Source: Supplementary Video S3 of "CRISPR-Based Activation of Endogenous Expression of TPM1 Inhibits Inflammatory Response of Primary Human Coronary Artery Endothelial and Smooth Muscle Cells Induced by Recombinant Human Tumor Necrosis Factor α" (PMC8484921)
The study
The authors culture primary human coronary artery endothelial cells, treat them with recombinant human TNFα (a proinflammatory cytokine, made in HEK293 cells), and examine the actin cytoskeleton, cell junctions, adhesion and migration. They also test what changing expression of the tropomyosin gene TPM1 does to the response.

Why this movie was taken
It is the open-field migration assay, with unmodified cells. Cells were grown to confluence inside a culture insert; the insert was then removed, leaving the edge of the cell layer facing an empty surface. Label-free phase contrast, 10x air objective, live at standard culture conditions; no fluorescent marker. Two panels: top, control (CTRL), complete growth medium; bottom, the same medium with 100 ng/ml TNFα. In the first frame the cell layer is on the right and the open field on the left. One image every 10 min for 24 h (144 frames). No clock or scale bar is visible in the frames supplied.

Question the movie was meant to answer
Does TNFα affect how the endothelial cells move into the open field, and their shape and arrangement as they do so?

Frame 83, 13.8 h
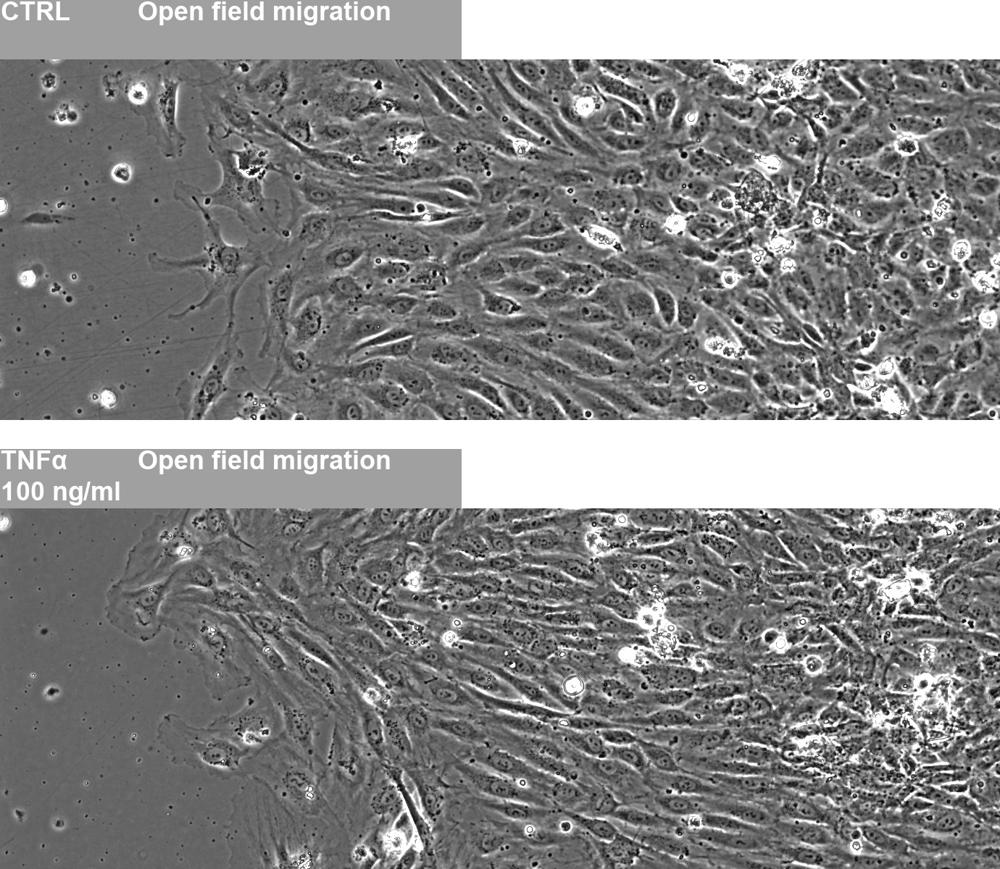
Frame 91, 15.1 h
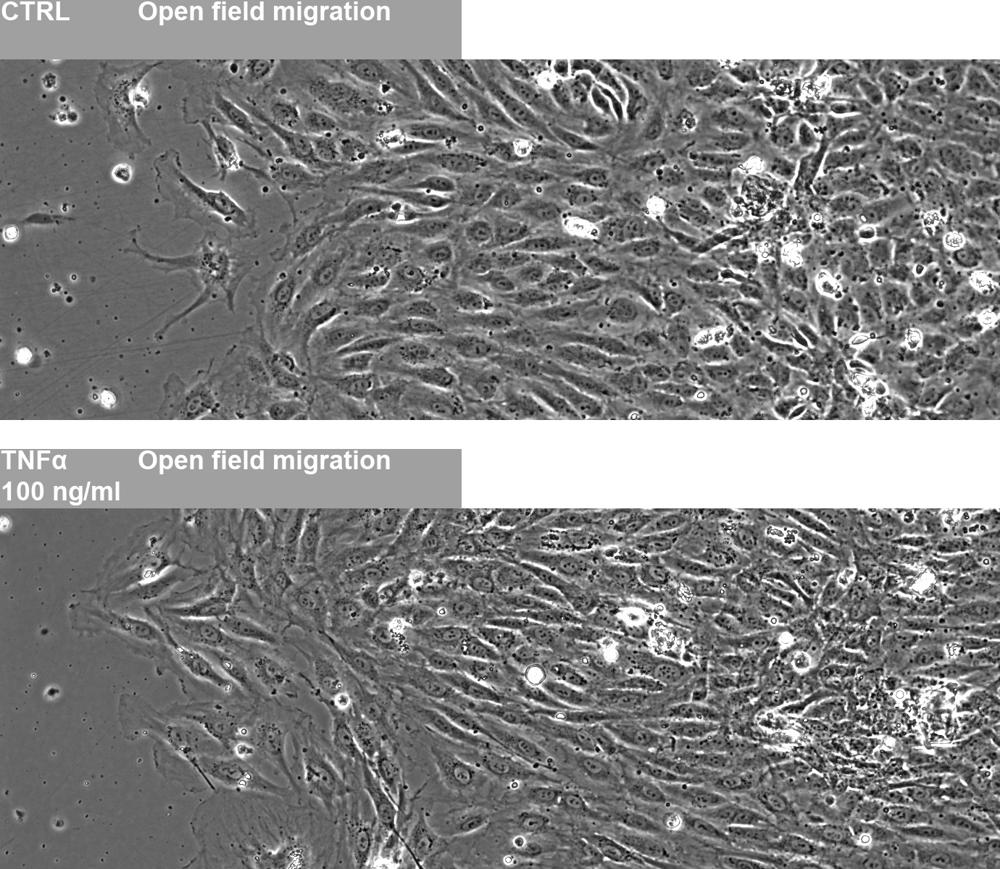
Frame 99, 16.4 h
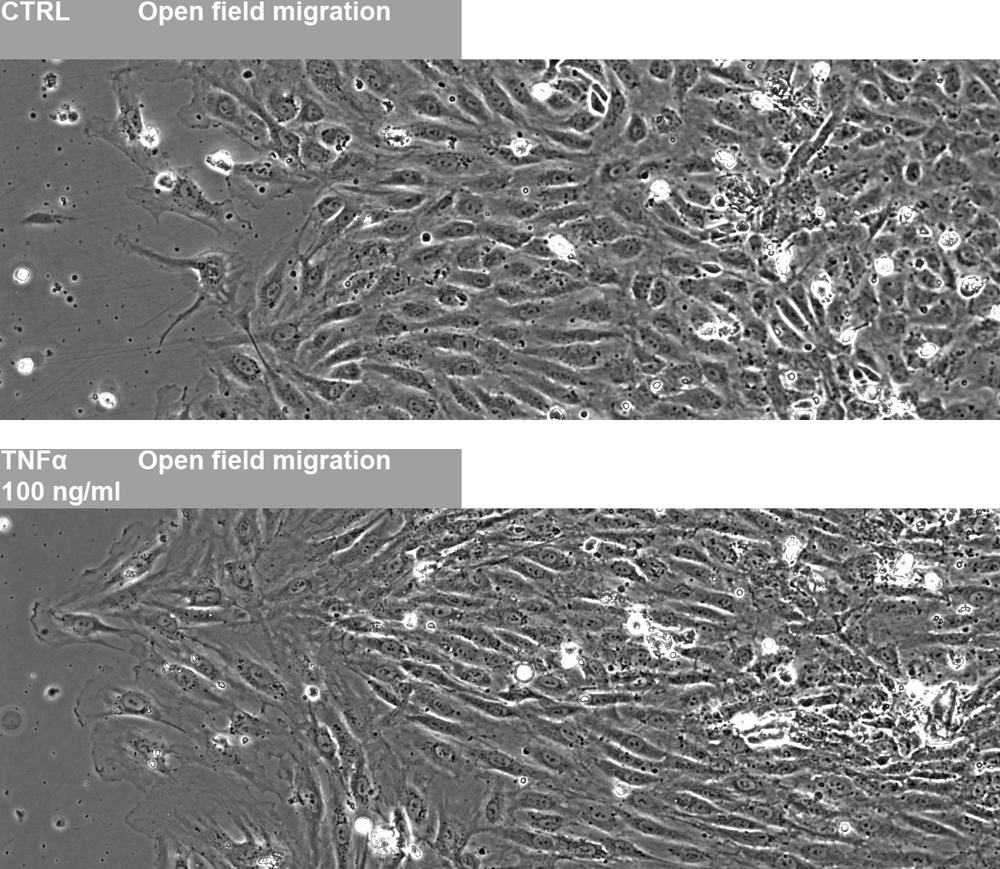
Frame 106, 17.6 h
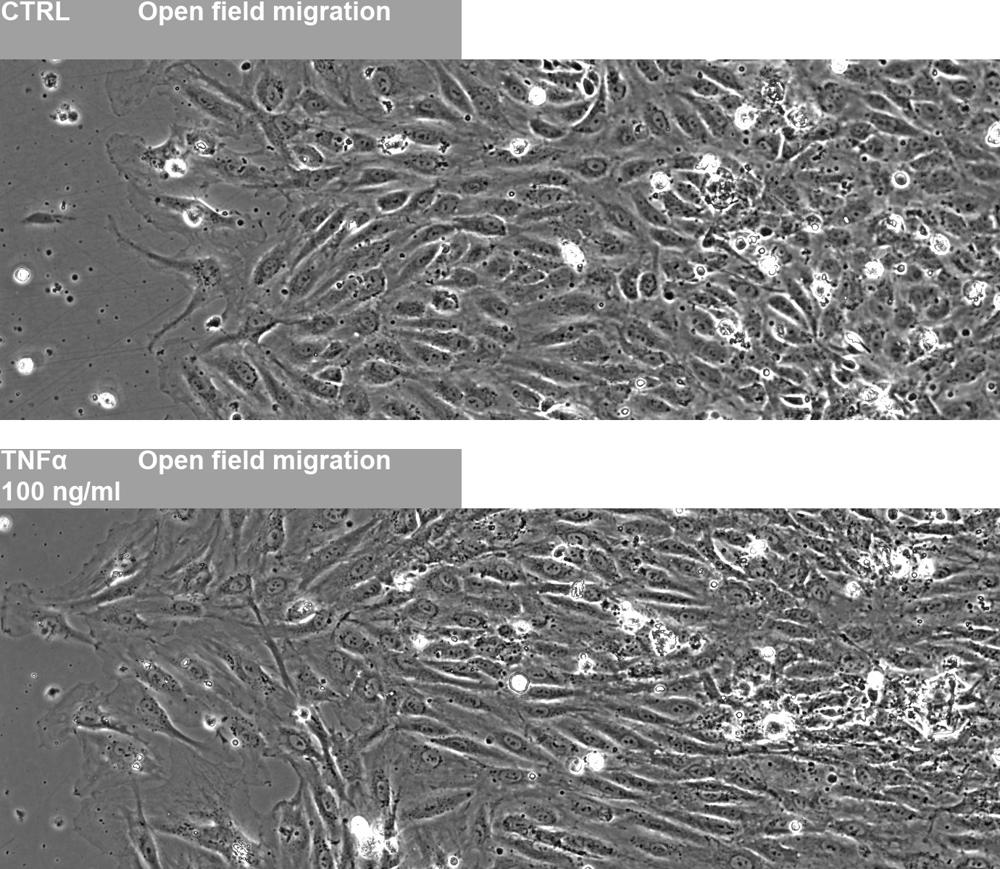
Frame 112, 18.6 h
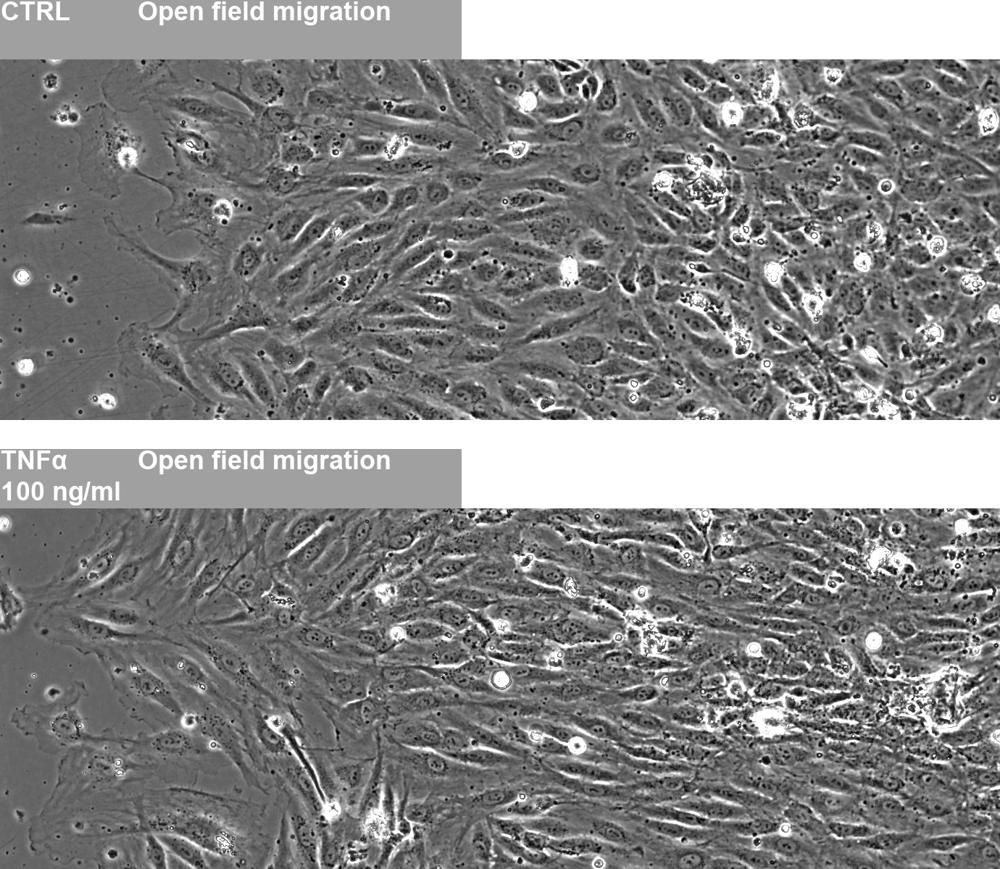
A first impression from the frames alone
Control followers turn along the margin and form nested arcs as the edge stalls. Seen: cells just behind the control edge begin to curve along the margin around 13.6-15.6 h, partly reorient outward, and from about 20.5 h lie in curved rows nested around an interior region, with the outermost spindles parallel to the edge. Net outward gain is small in the same period. Inference: the arcs resemble the rounded head of a comet-like orientation defect, or cells bending against an edge that no longer yields. Edge-parallel cells cannot easily push outward, so orientation and stalling could reinforce each other. In TNFα the main array stays roughly along the migration axis.

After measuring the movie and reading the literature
Sideways edge cells do not stall the sheet
In the one untreated sheet filmed, cells behind the slowed edge end up in curved rows along the margin, but in all 5 local windows after 12 h where cells lay along that margin the edge still moved forward, so the rows are not shown to hold it back.

What could not be tested comes first. There is one control field and one leader loss; no force or actin signal; and no second open-field movie. Cause is therefore inferred throughout.

When the insert is lifted, the untreated sheet at first moves as fast as the TNFa sheet: both fronts cover about 340-360 um in 12 h. The control edge then gains almost nothing for about four hours and creeps afterwards, while TNFa leaves the field. The paper plots this in Fig 2F and notes the difference from the 12th hour.

The arcs are real. Followers lie along the control margin at 12.5-15.5 h, partly turn outward, and by 22-24 h form curved rows around an interior region. Alignment falls to -0.25 in the arc rows; two bands reach about -0.4 while the top two stay positive. A large loop carries half a turn steadily from about frame 130, as any rounded head must.

Does turning hold the edge back? Weak turning and slowing start together, at frames 77-83, so their order is unresolved; only strong edge-parallel order is late, at frames 127-131. But after 12 h, 5 of 5 edge-parallel control windows advance, at a median of 3.14 px per frame, against 14 of 31 other windows. In the wound movie all 48 control windows are edge-parallel and 35 advance by at least 1 px per frame. Over both movies 91 of 112 edge-parallel windows advance. Edge-parallel cells can thus sit behind a moving edge. Against my reading, TNFa edge-parallel windows are slower than others in three of four comparisons, and control speed and alignment share a trend in which alignment may lead.

Nor is the arrangement peculiar to control: the TNFa margin is mostly edge-parallel at 12-16 h. The first reader is right only about its deeper array.

The likely account is ordinary. One star-shaped leader separates at about 12-13 h and the cells beside it turn. Endothelial leaders are known to align followers, and elongated cells without that cue may settle along the margin, as they do at the wound edges. Compression is not enough: bulk cells do converge on the slowed edge, but convergence does not predict turning in control (p 0.64), though it does in TNFa (p 0.04).

The arcs are visible in Fig 2F and not discussed in the passages read; Figs S3, 7, 9 and S2 add nothing on them. Half defects in endothelium are published. I judge this a modest new case of a known kind.

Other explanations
1. Reinforcing loop (edge-parallel cells cannot push, so turning sustains the stall): about 0.12. For: slow turning and slowing start within the same hour in control, so their order is unresolved; in TNFa, edge-parallel windows are slower in three of four comparisons (corr 0.41, 0.14, 0.52; left wound edge -0.12). Against: 5 of 5 late edge-parallel control windows advance, with speed-alignment correlations of -0.20 and -0.23; flow does not clearly fall again when q1 drops from +0.07 to -0.25 (1.34 to 0.94-1.19 px/frame); 35 of 48 control wound windows advance at least 1 px/frame although all are edge-parallel, but 13 of 48 do not.

2. Compression against a slow edge: about 0.15. For: convergent flow at frames 77-109. In TNFa, edge-minus-bulk speed precedes q1 by 1-2 h (r 0.85-0.90; surrogate p 0.04). Against: absent in control, and the late arcs follow its fading.

3. Active +1/2 defect motion or buckling: about 0.08. For: steady +1/2. Against: any rounded head carries a half charge, and no defect-driven flow was shown.

4. Chance of one field (sideways inflow up to about 3 px/frame; debris, scratches): about 0.13, cannot be excluded.

5. Image artefact: about 0.02; individual spindles are visible and bright debris was masked.

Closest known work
Nearest opened: PMC4776176 (passages): HUVEC leaders align followers (under 10 deg next to the leader, random by about 250 um), with peripheral actin cables. Same: leaders organise follower orientation. Left as new: late margin-parallel curved rows in one control sheet, beside one separating leader, at an edge that still creeps.
PMC12518141 (passages): +1/2 and -1/2 defects in primary human aortic endothelial layers under shear flow. Same: half defects in endothelium. Differs: confluent, no free edge.
PMC11459176 (passages): model with shear-aligning flows and half defects; periodic boundaries.
PMC8064576 (passages): pulmonary artery endothelium; closure fast then slow; detached edge cells stop. No follower orientation in what I read.
PMC8170781 (opened): the orientation words searched gave no match.
Abstract only: PMC10019763, myoblast +1/2 defects; PMC13404738, growth compression at epithelial gaps.

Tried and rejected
My first wording, that the arcs come hours after slowing, was too broad: it holds for strong order only. Also dropped: that edge-parallel cells sit behind steadily advancing edges in all other sheets; 21 of 112 edge-parallel windows advance less than 1 px/frame, and 10 of 46 TNFa wound windows are not edge-parallel. Six-band lag correlation: signs differ between bands at every lag (TNFa output cut off). Local shear as driver: weak or absent axially; off-axis r 0.16 and 0.12 without a null. In control, near-edge speed and q1 correlate 0.58-0.70 at lags 0 to -3 h (q1 earlier), with no null and dominated by shared trend; this speaks for the first reader's loop and is not excluded. Optical flow recovers a synthetic shift but reads lower than the front, so only relative speeds are used. Fine-scale defect counts replaced by large loops. Raw edge contours jumped with loose leaders; the opened mask can still jump. Searches gave no direct match in titles and abstracts.

